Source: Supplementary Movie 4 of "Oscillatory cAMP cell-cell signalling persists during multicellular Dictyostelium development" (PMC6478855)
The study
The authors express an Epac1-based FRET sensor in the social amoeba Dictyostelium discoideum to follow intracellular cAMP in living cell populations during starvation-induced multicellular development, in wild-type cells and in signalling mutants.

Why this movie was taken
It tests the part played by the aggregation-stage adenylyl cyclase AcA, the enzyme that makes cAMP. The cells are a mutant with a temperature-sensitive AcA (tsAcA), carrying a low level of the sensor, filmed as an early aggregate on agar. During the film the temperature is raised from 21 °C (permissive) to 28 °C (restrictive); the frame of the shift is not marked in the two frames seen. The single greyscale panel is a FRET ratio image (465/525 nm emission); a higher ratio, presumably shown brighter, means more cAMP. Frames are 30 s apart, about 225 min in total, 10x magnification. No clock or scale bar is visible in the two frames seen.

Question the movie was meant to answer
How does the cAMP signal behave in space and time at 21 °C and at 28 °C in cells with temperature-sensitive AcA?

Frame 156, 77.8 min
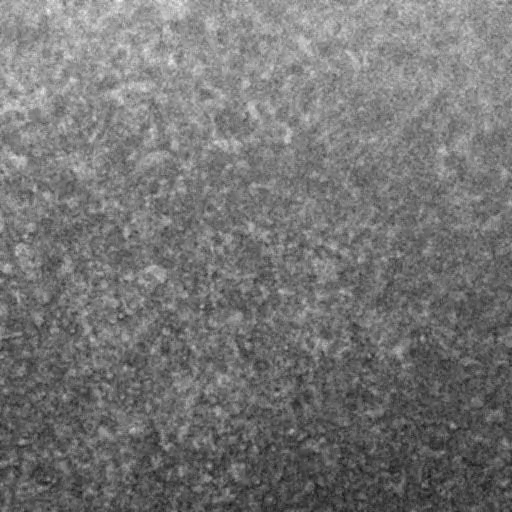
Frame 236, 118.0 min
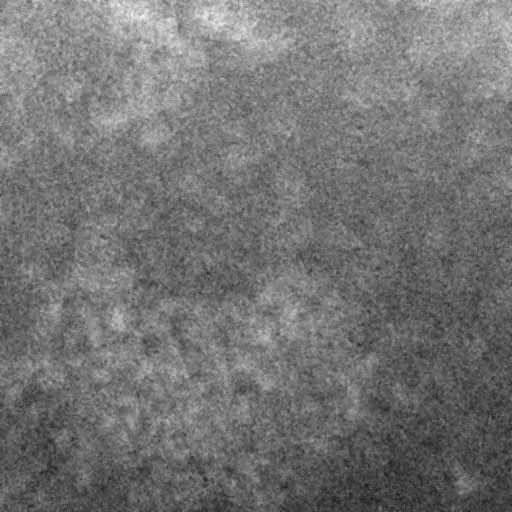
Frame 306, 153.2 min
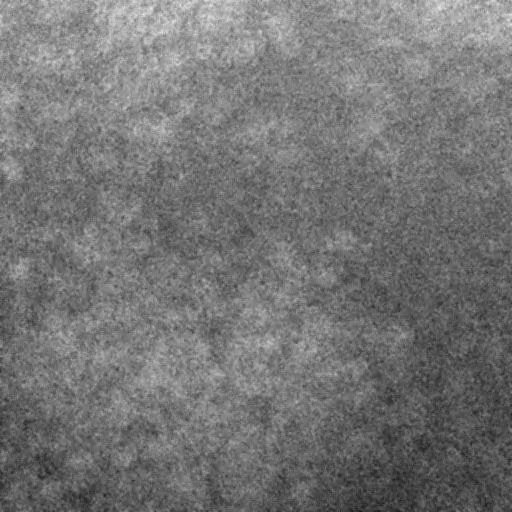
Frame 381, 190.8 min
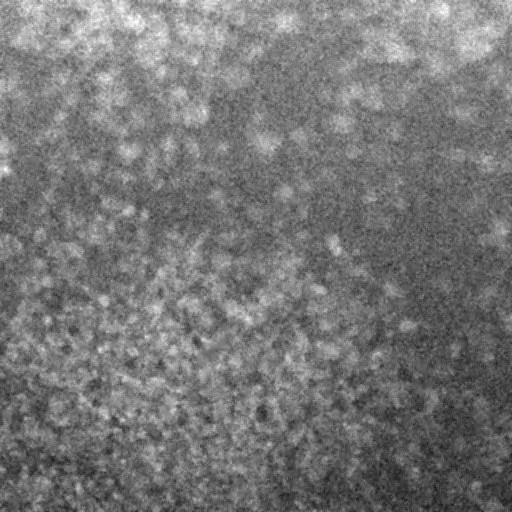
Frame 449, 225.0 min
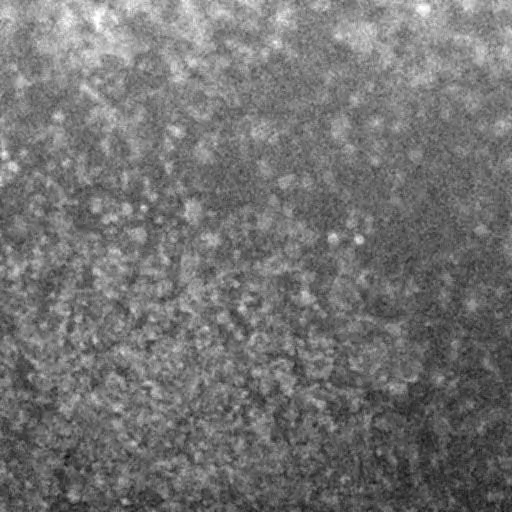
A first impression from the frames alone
CAMP waves stop within one or two cycles and stay absent for almost 100 min. About seventeen regular pulses, the last at a spacing of 3 to 3.5 min, end with a weak, partial flash near 126 min (earlier notes). No region pulses again, even after cells become sharply resolved from about 186 min. Relay failed quickly instead of fading over many cycles. From established knowledge, relay is a threshold process, so a modest fall in AcA activity in every cell could silence the population at once. Inference: a threshold may have been crossed while some AcA activity remained. The temperature shift is not marked in the film.

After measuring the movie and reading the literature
Signal waves shrink inward, then go silent
In one film of slime-mould cells with a heat-sensitive cAMP-making enzyme, the pulsing area shrank for about 40 minutes, a second territory faded gradually, and one last mound kept pulsing for four or five cycles after the warming before going silent within about two cycles, with no detectable waves for the remaining 95 minutes.

Starving Dictyostelium cells relay cAMP pulses made by the enzyme AcA. The first reader saw pulses in a temperature-sensitive AcA strain end within one or two cycles and stay absent, and inferred a threshold.

The threshold cannot be tested here: there is no temperature log, no measure of remaining AcA, no cAMP challenge, no single-cell traces and only one tsAcA film.

The silence is real. Of 64 blocks, 64 pulsed at 60-70 min, 15 at 110-120, 7 at 120-130 and none in any of the ten later windows. The film's own field-wide waves, added back at a tenth of their size, were detectable. For the late, local pattern the limit is nearer 20-30%. Focus recovered by 190 min without waves. Small or scattered pulses remain possible.

The speed was overstated. The active area shrank from 69% of the field at 60-72 min to 22% at 112, mostly before the paper's shift arrow at about 113 min. This may partly be cells gathering (inference). The upper territory then faded gradually, to 0.56, 0.32 and 0.16 of its earlier amplitude by about 117, 120 and 126 min; 78 of 122 places were below half by 118-121 min. This speaks against a sudden stop everywhere.

The core of the lower mound did stop fast. It gave four or five pulses after the arrow. At 121-124 min its median place kept 0.88 of its amplitude, and 73 of 126 kept at least 80%, although 34 were below half. By 130-133 min none of 126 remained. The local fall took a median 4.5 min, against 3.0 for a simulated instant stop.

In that mound the average fell nearly sixfold between 111 and 123 min while local strength fell about 10%. So part of the fade in an averaged trace, like the paper's, is places going out of step. In the paper's circle, as I placed it, local amplitude also fell, by about a quarter. Ax2 lost alignment in the same way before its own shift and kept pulsing, so losing alignment does not by itself stop the waves.

The main result is the source paper's: 'rapid inhibition', with this film plotted to 150 min and eight experiments stated. Its full supplement adds no tsAcA data. The nearest other study found cells stopping together with the mean in wild-type mounds.

Verdict: silence confirmed; a fast end confirmed only in one mound core; a sudden stop of the whole population not supported; cause inferred; threshold untested.

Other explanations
1. Fast, complete AcA inactivation with no special threshold, delayed by slow sample warming: about 40%. For: completeness. Against: nothing decisive; warming time unknown.
2. Gradual decline: true of the upper territory (0.68 to 0.16 over 112-127 min) and lower half. For the mound core, against: median 0.88 at 121-124 min; yet 34 of 126 places were below half and the 60-90 min mask declined steadily from 4.0 (75 min) to 1.9 (114). About 25% as the main mode.
3. Focus loss: sharpness fell from 100 min and may lower local amplitudes at small scale. Against it as the cause of silence: pulses visible at low sharpness to about 124 min, none after refocus. About 3% for the silence, but it could add to the apparent fade.
4. Continuing small or asynchronous pulses: not excluded below about 20-30% for local 3-min patterns, nor for scattered single cells. About 15%.
5. Normal developmental end of waves: Ax2 continues over a similar time, no slug seen. About 5%.
6. Early shrinkage is cells moving into mounds: plausible from loss of texture between masses, inferred.

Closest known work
Nearest: PMC6478855 (source, opened): same film and same stop; one averaged circle.
PMC6345914 (opened): asked whether waves in an elongating wild-type mound vanish by desynchronisation or by cells stopping together; found single cells stopped almost together with the mean. Same question; here the mean fell before the local signal, in 1 mound, with heat-inactivated AcA.
PMC10027319 (opened): spiral circulation, excitability; cites caffeine enlarging the spiral. No AcA shut-off in the passages read.
PMC10865387, PMC6408547, PMC2699541: search results only.
The original tsAcA paper (source's reference 24; optical-density waves need AcA) was not found in the open searches and not read, so novelty is limited to what was searched.
Left as new: only the spatial description of the failure in one film.

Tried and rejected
Focus loss as the cause of silence. Hidden field-wide waves (injection) and hidden local 3-min waves (weaker limit). Filter smearing (unfiltered peak-to-peak and simulated step). Circular mask replaced by a mask from 100-112 min and a fixed box. Smoothing scale: at sigma 5 and 10 px local rms held to 123 min, but at 20 px it fell 2.40 to 1.63, so 'local' means below about 20 px smoothing. Rotation: longest winding +1 run 10.5 min, against 8.0 before the arrow and 6.5 in silent noise, so not claimed; Ax2 gives 22-27 min. An abrupt stop everywhere: rejected by the upper territory. Caffeine movie: measurement failed.

